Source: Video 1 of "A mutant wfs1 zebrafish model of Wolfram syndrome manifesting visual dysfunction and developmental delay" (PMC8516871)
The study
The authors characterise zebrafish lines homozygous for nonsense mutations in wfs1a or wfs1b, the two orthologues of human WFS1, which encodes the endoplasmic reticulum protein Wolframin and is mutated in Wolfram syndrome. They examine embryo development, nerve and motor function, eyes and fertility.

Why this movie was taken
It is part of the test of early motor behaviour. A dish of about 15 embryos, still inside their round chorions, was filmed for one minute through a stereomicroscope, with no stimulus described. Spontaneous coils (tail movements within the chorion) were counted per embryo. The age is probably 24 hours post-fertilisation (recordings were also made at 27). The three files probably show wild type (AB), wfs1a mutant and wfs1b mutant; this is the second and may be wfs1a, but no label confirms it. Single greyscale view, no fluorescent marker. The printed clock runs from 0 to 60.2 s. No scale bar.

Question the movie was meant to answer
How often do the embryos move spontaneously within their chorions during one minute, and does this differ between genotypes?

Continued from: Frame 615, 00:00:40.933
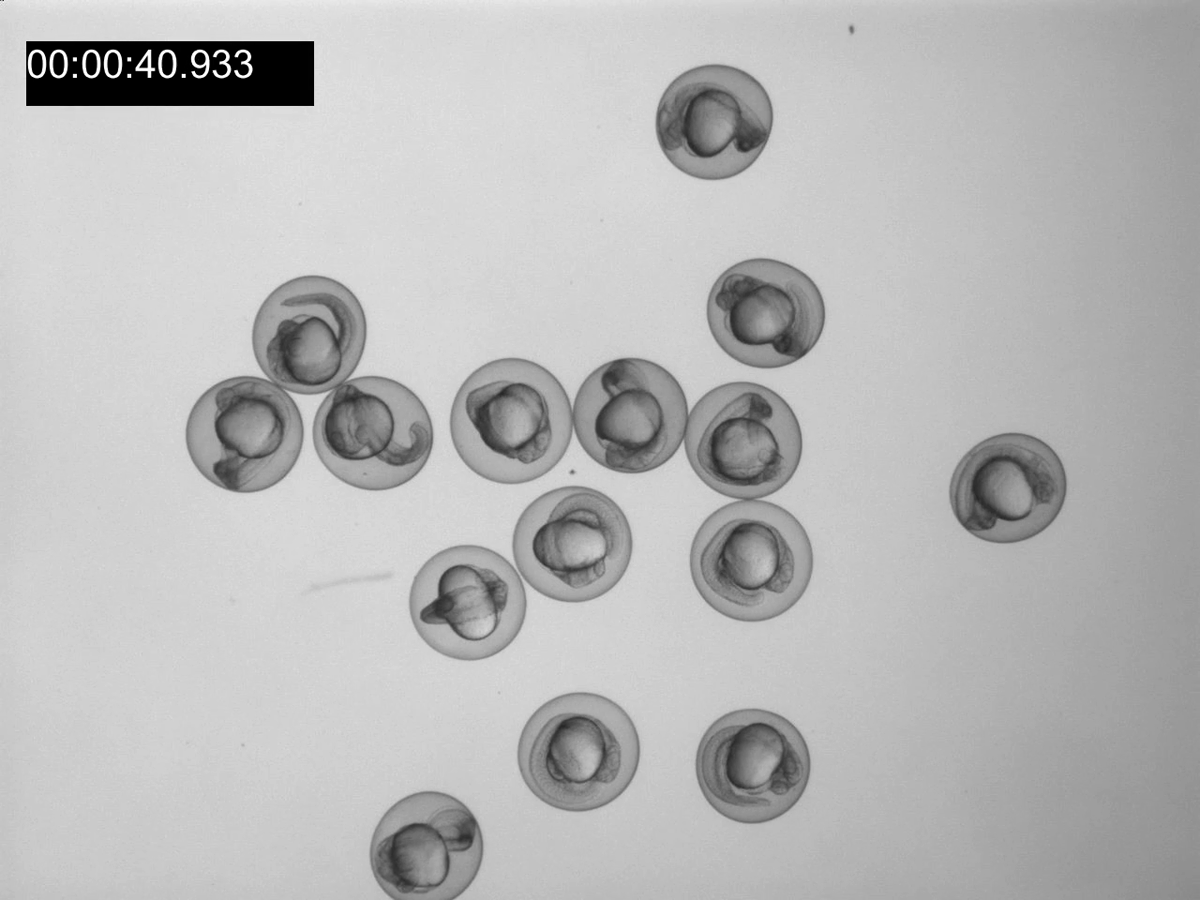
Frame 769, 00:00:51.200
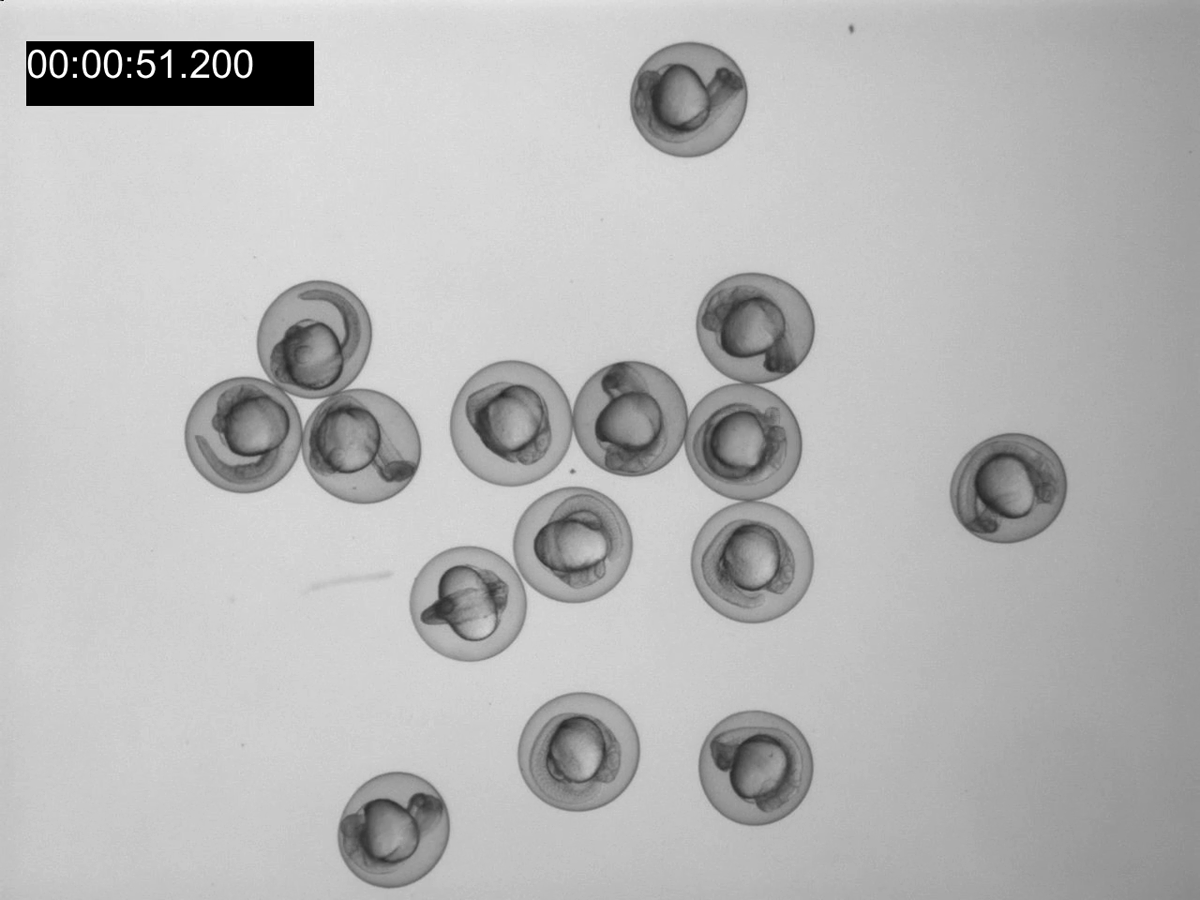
This is the busiest stretch: six embryos make about nine coils, and one is caught in the act. In the embryo at the end of the row, the tail leaves its free position from 50.9 s and the body turns until the tail lies close around the yolk, all within 0.4 seconds and inside a nearly stationary chorion. This supports the earlier inference that trunk muscle levers the body around. Its spinal motor neurons probably fired in a brief one-sided burst; it had made a smaller twitch at 48.1 s.

The leftmost embryo coils twice, at 42.9 and 46.2 s, the second time freeing its tail. The topmost also coils twice, at 44.0 and 47.8 s, and the lowest embryo, far from it, starts at 44.0 s too. The isolated embryo at the side twitches at 42.6 s, and the lower right embryo turns at 49.7 s. Repeats three or four seconds apart show that one embryo's circuit can recover quickly.

The neighbours touching the row-end embryo do not bend during its captured coil, so one coil need not trigger the next. The hooked tail of a trio embryo and the shift of the egg above the row come from slow rolling, without fast bends.

The total is about 28 coils in 51 seconds, a little over two per embryo per minute, but any Wolframin effect needs the other genotypes.

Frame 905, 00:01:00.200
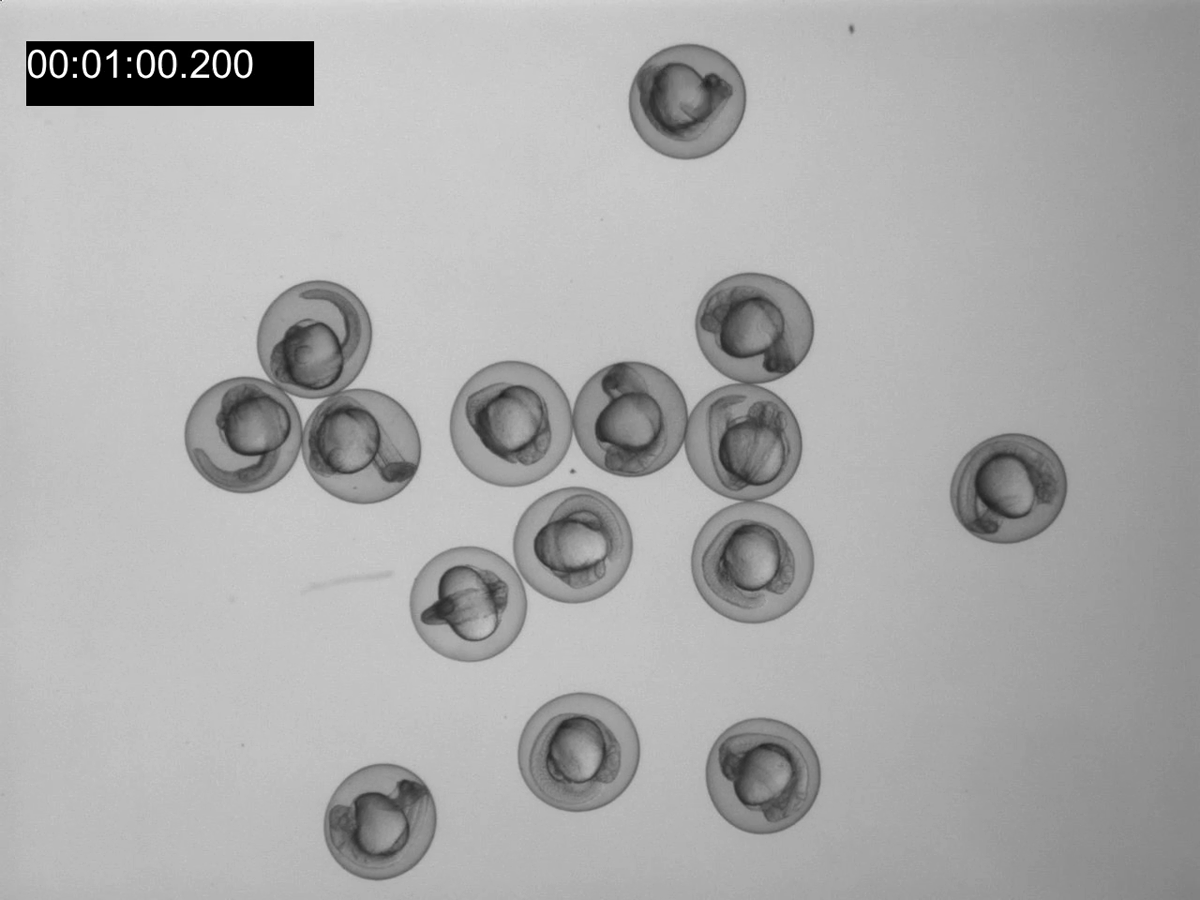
The group is quiet again: the coil seen at the end of the row finishes, and only one other embryo coils before the recording stops. The row-end embryo makes a second fast swing from about 51.5 s, less than a second after the first began, turning inside its stationary chorion until its tail is free and both eyes show; it settles by about 52.5 s. This is too fast for relaxation alone and may be a second contraction, possibly the other half of a double coil, though the side of each bend cannot be read.

For nearly eight seconds no embryo then starts a fast bend. The topmost embryo breaks the silence at 60.1 s, drawing its tail toward the yolk and nudging its egg within about 0.2 s, probably through one-sided trunk contraction, and this coil is still under way at the last frame. The lowest and lower right eggs only slide slowly after their earlier coils.

The total is about 29 coils, or just over 30 if paired swings are counted separately: roughly two per embryo per minute. Two embryos, one in the centre and one near the bottom, never coiled visibly. That is the number expected by chance at this rate, so it need not mean a defect. Motor output is clearly present, but only comparison across genotypes can reveal a Wolframin effect.

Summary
At about one day, zebrafish spinal circuits drive coiling without a stimulus. In earlier work, pacemaker-like interneurons coupled by gap junctions depolarised and recruited motor neurons on one side, and the trunk muscle bent (PMC3525839). Here only the muscle output is visible.

All 15 embryos rested through the first 0.4 s. Their coils then came unevenly: about four in the first ten seconds, then six, two, seven and nine, and only one new coil in the last nine seconds. Most were fast swings over within a second, with the body turning inside the chorion. The row-end embryo swung twice between 50.9 and about 52.5 s inside a nearly stationary chorion, showing active bending. The topmost embryo coiled most often, near 8, 24, 44, 48 and 60 s. Eggs also rolled and slid slowly for seconds without any fast bend, so changed posture overstates coiling in some intervals. Two embryos, one in the centre and one near the bottom, never coiled visibly.

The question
The movie answers this partly. Scored by fast bends, the dish made about 29 coils, or just over 30 if paired swings count separately: roughly two per embryo per minute, ranging from none to five. Small twitches may be missed. The embryos are clearly not generally paralysed. The other two files with this caption, scored by the same measure, gave roughly three and four coils per embryo per minute, so this dish was the least active. That is one dish each, with genotype and exact age unconfirmed and the count still including some passive jolts, so whether wfs1a or wfs1b loss alters the rate cannot be judged here.

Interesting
First, the topmost egg slid for about 5 s after its coil near 24 s, slowing smoothly, and for longer after the one near 8 s. A coil probably unbalances the embryo, and the egg then rolls passively to a new rest. I am fairly confident. Tracking trunk and chorion separately, with and without a muscle blocker, would test this and prevent rolling being scored as coiling.

Second, four embryos in separate eggs began coiling within 0.4 s near 36.5 s. Randomly shifted coil times give such a cluster in only about one or two of 100 tries, but the pattern was noticed afterwards, so confidence is low. A faint vibration could have triggered touch responses, which would inflate a spontaneous count. Filming on a damped stage, with a deliberate tap as a control, could decide.

Third, activity looks uneven, from five coils in one embryo to none in two. At two random coils per minute, about two of 15 would be silent by chance, so true differences are uncertain. Longer recordings of accurately staged, genotyped embryos would separate chance from developmental or Wolframin-related variation.

